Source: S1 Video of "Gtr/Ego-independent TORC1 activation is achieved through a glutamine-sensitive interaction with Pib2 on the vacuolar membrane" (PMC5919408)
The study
TORC1 is a protein kinase complex that controls cell growth in response to amino acids. The authors use Saccharomyces cerevisiae mutants, protein pull-downs and live imaging to study how TORC1 and its regulators respond to nitrogen starvation and to individual amino acids such as glutamine and leucine.

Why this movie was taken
It follows Tor1, the kinase subunit of TORC1, over time in living cells that are otherwise wild type (strain SKY222). Tor1 is tagged with GFP, shown in greyscale; there is no second marker for any organelle. Cells were grown in SCD medium with uracil and adenine (the methods instead give minimal medium with ammonium sulfate for time-lapse), then kept 30 min without nitrogen on a concanavalin A-coated glass-bottom dish. Filming follows addition of glutamine (0.5 mg/ml). Single panel, 100x objective, widefield DeltaVision system; 1 frame per min, clock printed from 0' to 29', played at 4 frames/s. Scale bar 5 µm.

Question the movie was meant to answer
Does the distribution of GFP-Tor1 in starved cells change after glutamine is added, and if so, how and when?

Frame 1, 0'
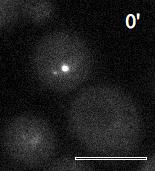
TORC1 is the kinase complex that budding yeast use to match growth to nutrient supply. Tor1, its catalytic subunit here fused to GFP, works with Kog1, Lst8 and Tco89, mostly on the vacuolar membrane, the surface of the cell's main amino acid store. Other work shows that amino acids activate it through the Gtr1-Gtr2 GTPases of the EGO complex, and that glutamine also acts through Pib2. Active TORC1 promotes protein synthesis and restrains autophagy; without nitrogen its activity falls. In other studies, nitrogen or glucose starvation gathers TORC1 into a body at the vacuole edge [PMC9499541], and in glucose-depleted cells this can be an inactive helical assembly called a TOROID [PMC10023571]. The experiment asks whether glutamine redistributes Tor1 in starved cells.

After 30 min without nitrogen, the central cell concentrates at least a tenth of its total signal in one intense punctum about 0.5 µm across, with a much fainter one beside it. The rest is haze, part of it probably autofluorescence, with no clear vacuolar rim. So many Tor1 molecules are clustered at one site. It could be a starvation-induced perivacuolar body or a signalling endosome, which carries TORC1 in other studies too [PMC9584352]; no organelle marker separates them. Neighbouring cells show only diffuse signal, one with a blurred brighter patch; they may lack foci or hold them outside the focal plane. GFP-Tor1 reports location, not kinase activity.

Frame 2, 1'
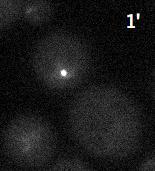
One minute after the first frame, Tor1 in the central cell is still gathered at one site. The main punctum is as compact and intense as before, so glutamine has not produced any visible dispersal yet. If the cluster is a TOROID-like assembly or a perivacuolar body, it has outlasted the first minute. Amino acid signalling to TORC1 can act within minutes in other studies, so the kinase could already be responding without any change in location.

The punctum has moved about 0.3 µm while the cell stayed in place. That is a small step, compatible with a body jostling in the cytoplasm or sliding along a membrane. Its faint companion is no longer visible: it may have joined the main cluster, come apart or left the focal plane, and one frame cannot tell these apart. In the neighbours, Tor1 stays diffuse, with weak blurred patches that shift or appear, probably out-of-focus foci drifting in depth. No vacuolar rim has emerged.

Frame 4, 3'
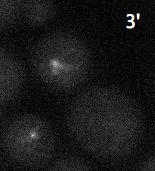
Tor1 in the central cell has lost its tight clustering in the focal plane. The punctum stayed compact and intense through 2', only slightly elongated, then within the next minute became a dimmer, lobed patch about 0.7 µm away. One reading is that glutamine has started to loosen the assembly, releasing Tor1 into smaller clusters or onto nearby membrane. The other is that the body moved out of focus, since blur alone would lower its peak and spread its light. About three quarters of the excess signal is still found around the patch and the whole cell is no dimmer, so most of this Tor1 has not gone far.

The surrounding cells favour caution. A small focus sharpened in a neighbour that had shown only a hazy patch, and the focus of the cell above vanished, in the same minute. A change in focal depth could explain this, although foci also move independently inside cells. Another cell comes into view at the edge in this minute, probably by shifting on the dish, and says nothing about Tor1. The neighbour's punctum shows that Tor1 clusters still exist at 3', and no vacuolar rim is visible yet. Dispersal is therefore possible but unproven; a bright punctum returning would argue against it.

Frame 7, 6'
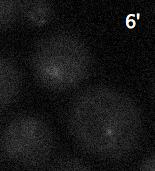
Tor1 in the central cell is still held in one dense assembly at least five minutes into the glutamine recording. The punctum sharpened again at 4' and was compact and intense at 5', so the dimming at 3' was probably the body leaving focus rather than glutamine dispersing it. True disassembly and rebuilding within two minutes is possible, but a cluster moving in depth is simpler.

By 6' the central cell again shows only a broad, dim patch near the same site. Blur could explain this too, especially since a small Tor1 focus appears in the large neighbour, which had looked diffuse, in the same minute. The smaller neighbour's focus weakened at 4' and was lost by 5', while the central one was sharpening, as expected if clusters lie at different depths. Release of Tor1 after 5' remains possible, but with no vacuolar rim visible, there is no sign of where it would have gone. Whether the punctum returns again is the test.

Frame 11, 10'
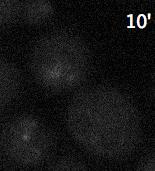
Tor1 in the central cell is still packed into a dense assembly at least eight minutes into the recording. The punctum returned at 8', compact and holding about the same tenth of the cell's signal as at the start, so the test set at 6' argues against dispersal by that time. Its lower absolute brightness matches the bleaching of the whole field. At 7' the same cell showed a lobed, arc-like patch with a brighter spot, which could be a defocused body, several small clusters or a short stretch of membrane. By 9' only haze was left, and at 10' two dim patches lie on the side of the cell facing its two neighbours. A mobile body passing through the focal plane still explains this alternation better than repeated assembly and disassembly, though loss after 8' cannot be excluded.

The smaller neighbour carries a weak focus through most of these minutes, shifting position and still present at 10', so some Tor1 remains clustered there too. The cell above shows a small focus at 7' and 9' but not at 8' or 10'. The large neighbour's focus had blurred by 7', but a soft patch lies at the same site at 8', so its cluster may simply be out of focus. With no vacuolar rim emerging, any glutamine-driven TORC1 reactivation by now has not required a visible, wholesale redistribution of Tor1.

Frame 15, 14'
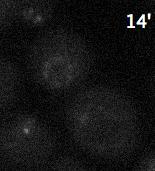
Tor1 in the central cell now appears to line a membrane: at 12' a faint ring with a small bright spot emerges around a darker interior, weakens at 13', and by 14' is clearer though still incomplete. It is about half the cell's width, and its size and shape fit the vacuole, where TORC1 normally resides. At 11' no such rim could be traced, but three frames of differing clarity do not yet make it stable.

The intense punctum has not returned since 8', its longest absence so far. Glutamine may therefore be releasing clustered Tor1 onto the vacuolar membrane, but the ring could also be a rim present all along and only now in focus while the body lies out of focus. Bleaching is a poor explanation for the missing punctum, since the cell's diffuse signal has hardly changed since 8'.

Release is not uniform across cells. The smaller neighbour's focus blurred at 12' and 13', then was sharp at 14' beside a faint arc, and the cell above shows a focus in every frame from 11' to 14'. A soft patch also sits near one edge of the large neighbour at 13' and 14'. Clusters and membrane-associated Tor1 may thus coexist; a persisting rim without the central punctum would strengthen the case for redistribution.

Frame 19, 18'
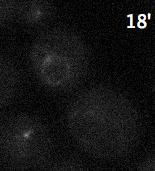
Tor1 in the central cell now lies more consistently along what is probably the vacuolar membrane. The ring blurs at 15', carries a thick bright arc with a fainter remainder at 16', is recognisable again at 17' and closes around a darker interior at 18', which makes a chance blur unlikely. The rim is uneven: two small spots sit on it at 17' and a broader patch at 18', as if Tor1 occupies membrane domains or small clusters attached to the vacuole.

The intense punctum has now been absent for ten minutes, which strengthens the case for redistribution in this cell. A body parked out of focus could still hide it. Bleaching could not easily do so, because the cell's diffuse signal has fallen by less than a tenth since 8' and foci elsewhere are still bright.

Other cells still hold dense clusters. The large neighbour shows a sharp punctum at 16', within about 0.4 µm of its soft patch at 14', most simply one mobile body crossing the focal plane. The smaller neighbour's focus fades by 16' but is bright and elongated at 18', and the cell above keeps a small focus throughout. Any glutamine-driven release is therefore incomplete or differs between cells.

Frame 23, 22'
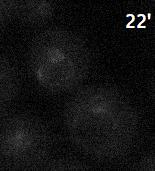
Tor1 in the central cell remains mostly along the probable vacuolar membrane, now for several minutes, but part of it stays concentrated on one side. Small spots sit on the rim at 19', a clear arc shows on the opposite side at 20', and at 21' a compact focus lies against a ring that can still be traced most of the way round. This focus holds about half the share of the cell's signal that the early punctum did, or less, so it could be a remnant of that cluster attached to the vacuole, or a membrane domain where Tor1 gathers. At 22' it is a broad patch near the same site, with a second small spot on the side of the rim. Release to the rim thus looks partial, if it is release at all.

Dense clusters clearly survive elsewhere at 21': the smaller neighbour keeps the bright, mobile focus seen since 18', and a sharp punctum reappears in the large neighbour after four minutes out of view. At 22' both become broad patches near their previous sites, as the central focus does. Three cells blurring in the same minute is most simply a shared focus change rather than simultaneous disassembly. Twenty minutes into the recording, glutamine has therefore not dissolved all Tor1 clusters.

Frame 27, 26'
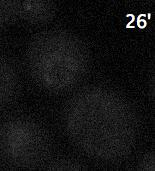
Tor1 in the central cell is now spread around the probable vacuolar membrane with less of it held in any one spot. A small focus remains on the rim at 23', then the ring is nearly continuous around a darker interior by 25', with only a broad, weak thickening on one side, and it is fainter but still traceable at 26'. This fits Tor1 moving from a dense cluster onto the vacuole, although the original body could still be out of focus.

The smaller neighbour's focus sharpened again at 23', so its blur at 22' was not disassembly. It then weakened and broadened to haze by 26'. The large neighbour has no clear focus after 22', and the cell above shows a small spot at 23' and faintly at 26'. Fewer clusters may mean late, gradual release. Bleaching over these minutes is slight, but defocus would also dim them, and three minutes without a sharp focus is shorter than earlier absences.

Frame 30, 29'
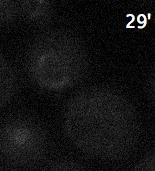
Tor1 in the central cell ends the movie along what is probably the vacuolar membrane, still unevenly. A lower-contrast rim shows through haze at 27', a ring with a small spot on one side at 28', and at 29' an incomplete ring with two weak thickenings. These could be membrane domains or small remaining clusters, and their changing positions suggest mobile Tor1 or shifting focus. The intense punctum has not returned since 8', so a gradual move from cluster to vacuole, with the rim first recognisable at 12', is the best reading for this cell.

Clustering has not ended everywhere: the cell above shows a sharp focus at 27', blurred by 28', and the smaller neighbour's broad patch tightens slightly at 29' without becoming a sharp punctum. The large neighbour shows no clear focus. Redistribution after glutamine therefore looks slow and incomplete. Bleaching removed nearly half of the diffuse signal over the movie, but mostly before 9', while the punctum was still being seen, so it does not explain the loss. Without an untreated control here, and with focal drift possible, this movie alone cannot prove that glutamine caused it, or that the Tor1 on the rim is active.

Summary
TORC1 couples yeast growth to amino acid supply. Other work places it mainly on the vacuolar membrane, where amino acids activate it through Gtr1-Gtr2/EGO and glutamine also acts through Pib2; nitrogen starvation can gather it into a body at the vacuole edge [PMC9499541]. Here, after 30 min without nitrogen, the central cell held at least a tenth of its signal in one intense punctum (0'), a perivacuolar body or a signalling endosome. This cluster moved and faded at 3', but was sharp again at 5' and 8' with about the same share of the signal, so the early fading was probably defocus. It was not seen as an intense punctum afterwards. From 12' Tor1 traced a faint ring of varying clarity, probably the vacuolar membrane, which was nearly closed at 18' and 25' and still present, incomplete, at 29'. Weaker foci and patches persisted on it. The smaller neighbour's focus was sharp at 14', 18'-21' and 23', then broadened; the large neighbour showed transient puncta (6', 16', 21'), and the cell above had a focus on and off to 27'. Tor1 probably moved gradually and incompletely from cluster to vacuole in the central cell.

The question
Partly. In the central cell, Tor1 changes from one dense punctum (0'-2', 4'-5', 8') to a weak, uneven rim (12' onward, clearest at 14', 17'-18', 21', 25' and 28'). The rim becomes recognisable 4 min after the last intense punctum, so the change looks slow rather than immediate. The mechanism is less clear: Tor1 may leave the cluster for the vacuole, or a pre-existing rim may come into focus while the cluster moves away. Other cells do not change uniformly, with sharp foci at 21' in both neighbours and at 27' in the cell above. Bleaching is mostly over by 9' and cannot by itself remove the punctum, but a single focal plane and no untreated control prevent attribution to glutamine, and location does not report kinase activity.

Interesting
1. Cells differ in how long they keep Tor1 clusters. The central punctum was last seen at 8', while the smaller neighbour's focus was sharp until 23' and that of the cell above until 27'. Vacuolar amino acid stores or cluster size might set release time, or the lasting foci may be signalling endosomes, a separate TORC1 pool in other work [PMC9584352]. Confidence is low because of defocus; z-stacks of many cells with an endosome marker, with and without glutamine, would test it.

2. Tor1 on the probable vacuolar rim is uneven, with spots at 17', a focus at 21' and thickenings at 29'. These could be membrane domains or cluster remnants. I am fairly sure of the unevenness but unsure of its cause. Co-imaging Vph1, a vacuolar membrane marker, with Pib2 or Gtr1 would help; photoconverting the punctum would show whether its Tor1 supplies the rim.

3. The cluster persists to 8' with no smaller share of the signal, whereas glutamine gives a rapid, transient and then a sustained TORC1 activation in other studies [PMC9584352]. Reactivation may therefore precede visible release, perhaps using unclustered Tor1. This is speculative; Sch9 phosphorylation, a TORC1 readout, could be timed against GFP-Tor1 imaging in parallel.

